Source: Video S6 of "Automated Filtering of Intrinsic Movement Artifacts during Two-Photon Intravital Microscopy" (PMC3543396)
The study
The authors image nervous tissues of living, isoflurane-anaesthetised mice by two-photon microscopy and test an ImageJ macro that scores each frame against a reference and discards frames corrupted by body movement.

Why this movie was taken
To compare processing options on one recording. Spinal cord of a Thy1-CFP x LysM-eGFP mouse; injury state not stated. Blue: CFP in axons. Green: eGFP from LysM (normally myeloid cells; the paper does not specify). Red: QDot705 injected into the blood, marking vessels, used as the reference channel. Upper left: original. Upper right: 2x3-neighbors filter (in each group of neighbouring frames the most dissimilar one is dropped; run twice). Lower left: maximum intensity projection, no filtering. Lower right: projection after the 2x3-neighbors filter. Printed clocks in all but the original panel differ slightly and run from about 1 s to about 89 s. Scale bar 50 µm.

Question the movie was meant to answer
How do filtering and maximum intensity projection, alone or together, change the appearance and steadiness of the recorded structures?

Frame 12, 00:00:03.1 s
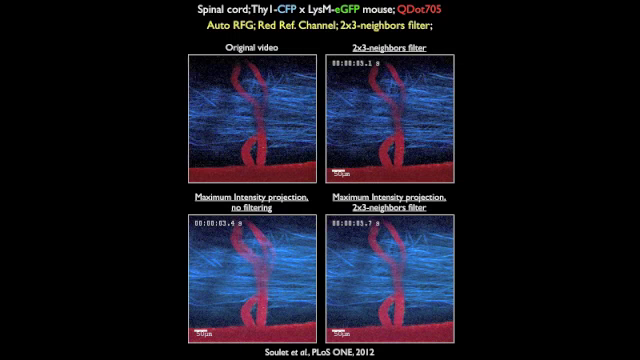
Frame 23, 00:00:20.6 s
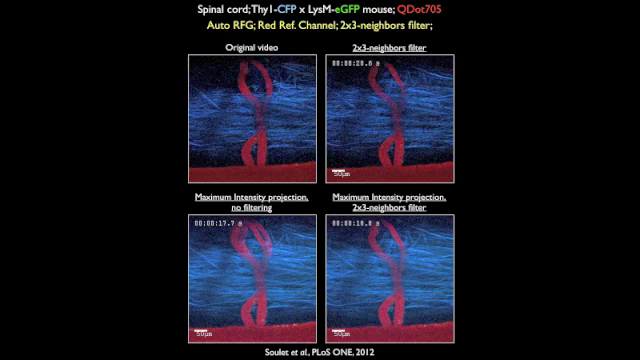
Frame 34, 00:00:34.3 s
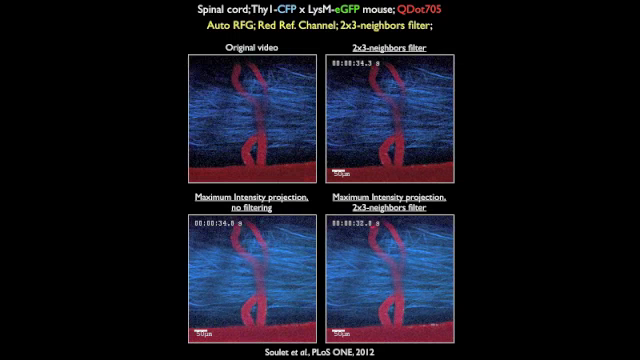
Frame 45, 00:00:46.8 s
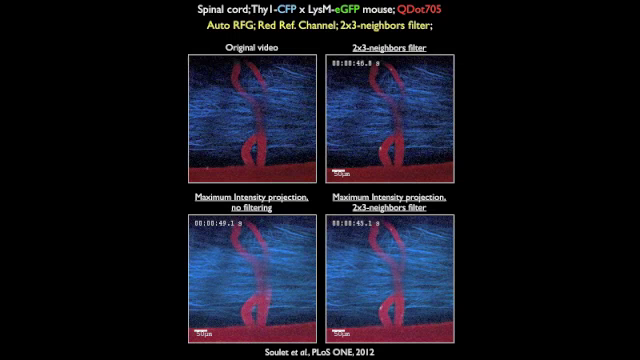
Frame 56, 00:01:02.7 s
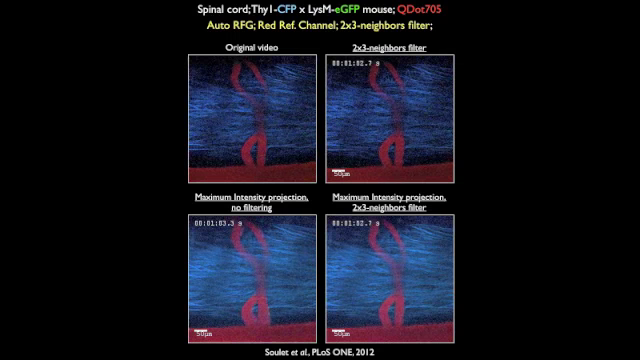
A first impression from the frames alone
The pushed stretch marches along the scan, as if a regular slow breath were sampled by a strobe. Seen: unfiltered projections advance about 2.85 s each, and single views can be about 0.57 s apart. From about 37.7 to 49.1 s the smear passes in order from shaft to upper near loop, whole near loop and near limbs. From 23.4 to 34.8 s it goes from the near loop to the far branches, then to a clear view. A similar far-to-near passage occurs from about 72 to 80 s. Inference: this ordered passage is expected if a nearly periodic push slips slowly in phase against the scan, with clear views when it falls between scans. If there is one push per projection block, its period would be near 3 s, about 20 per minute, which is slow for a mouse and would suggest deep anaesthesia or gasp-like breaths. A displaced stretch of roughly a quarter to a third of the field would mean each push lasts only about 0.15 to 0.2 s. The artefact could therefore be used to recover a breathing waveform. The order is imperfect, for example around 49 to 63 s, so irregular breathing is possible.

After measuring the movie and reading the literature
Slow, breath-like pushes, strobed by the scan
In this one movie the mouse's spinal cord is nudged sideways for about a fifth of a second roughly every 3.3 seconds, probably by slow anaesthetised breathing, and because each picture is drawn line by line the nudge lands at a gradually changing height, sometimes drifting down the picture and sometimes back up.

No respiration or ECG record exists and the frame rate cannot be changed, so the cause of this movement cannot be tested here. What can be tested is its timing.

A two-photon scanner draws each frame line by line, so a movement shorter than a frame bends only the lines drawn during it. The first reader proposed that the bent stretch marches because a regular breath is strobed by the scan. The principle holds in this one recording; the period and direction need correction.

Clocks give a raw frame every 0.571 s and projections of five frames. The unclocked original panel was timed by matching the noise of 29 frames, to within half a frame. In it, 13 of 69 frames carry a stretch pushed right by up to 8 pixels, about 30 um; the filtered panel has none. Seven complete pushes last 0.18-0.23 s at half height.

Of the reader's three ordered passages, two are confirmed (23-35 s, 72-81 s). The third, 38-49 s, turns back up at its end, and the smear climbs until about 58 s.

The original panel alone scores best at a push every 5.8-6.0 frames. The best chain has 28 pushes, 13 seen directly, interval 3.34 +/- 0.24 s, about 18 per minute; 26 of 28 blocks with a fitted push show a smear and 4 of 4 without are blank. Its score exceeds 337 of 337 block shuffles, and a chain from the original panel alone predicts 19 held-out blocks modestly (r = 0.26, p = 0.0016). The interval hovers around six frames, so the smear slides down when it lengthens and up when it shortens: 15 and 10 of 27 steps. One push per projection is not supported.

Several results went the other way. A strict period fits poorly. The projections alone, and a first joint score, preferred two frames; correcting for double counting reversed this. Early intervals differ between fits and are unreliable. Block alignment was set on the same movie.

Breathing is inferred from slowness, brevity and the authors' label on a sister movie. Its rate is below the 60 per minute quoted as typical. Another cord movie, S4, has peaks about every 4.8 s; marching was not measured in any other movie.

The paper attributes such motion to breathing and plots recurring peaks for other movies. Galene (PMC6037484) already recovers physiological frequencies from within-frame displacement. This is most likely an ordinary physiological artefact: a new case of a known kind.

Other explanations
1. One push per projection, period at or just under 3 s (reader's version): 5 of 30 interior blocks show no push, the original panel prefers 5.8 frames to 5.0 (105 v 63), and 10 of 27 phase steps go up the image. About 4%.

2. Faster breathing at about 2 or 3 frames (35-52/min): favoured by the uncorrected joint score and by the projections alone at 2.0, but corrected totals are 113 and 160 against 210, and only 13 of 69 original frames are displaced. About 4%.

3. Random order of twitches: 0 of 337 shuffles reach the observed score. A shuffle tests order, not cause; occasional irregular pushes, especially before raw frame 27, remain possible. About 3%.

4. Heartbeat: established mouse rates would put several pushes in every frame; 56 of 69 frames have none of this size. Excluded for the large push; smaller cardiac motion was not tested.

5. Encoding or projection artefact: 13 single original frames show the stretch, and held-out projections agree. Excluded. Held stills at both ends were not counted as repeats.

6. A non-respiratory periodic movement (reflex, vascular, equipment): brevity argues against slow vascular tone, but without a respiration record it is not excluded. About 10-15%.

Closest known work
PMC6037484 (Galene; opened in passages) is nearest. It estimates displacement within raster frames and takes its spectrum, finding a 5.4 Hz heartbeat and slower motion of 0.2-2.2 Hz in mouse abdominal windows. Same: physiological motion frequency recovered from scan distortion. Different: organ, and no slipping of breaths against frame rate in the passages read. It quotes about 60/min under about 1% isoflurane, which is much faster than the 18/min here and so is also a caution against calling this push ordinary breathing.
PMC3101223 (opened in passages): cyclic breathing motion in anaesthetised rat spinal cord, compensated in z; no line-phase analysis seen.
PMC7187339 (opened in passages): review; breathing generates most spinal cord motion.
PMC10245895, PMC3468146: search entries only.
Left as new: only this recording's interval series and the direction reversals.

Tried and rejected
Strictly periodic comb: no clear winner. Joint chain over all periods: winner at 2.0 frames, attributed to double counting and replaced by corrected scores and an original-panel-only fit; the shuffle test covered periods 4-8 only. Starting blocks one frame later, as printed projection clocks suggest, put frames 36, 49 and 62 in blocks without their smear; raw 5k to 5k+4 agrees. First smear map had a bleaching baseline, replaced. Cardiac ripple not attempted: a pixel is about 4 um.

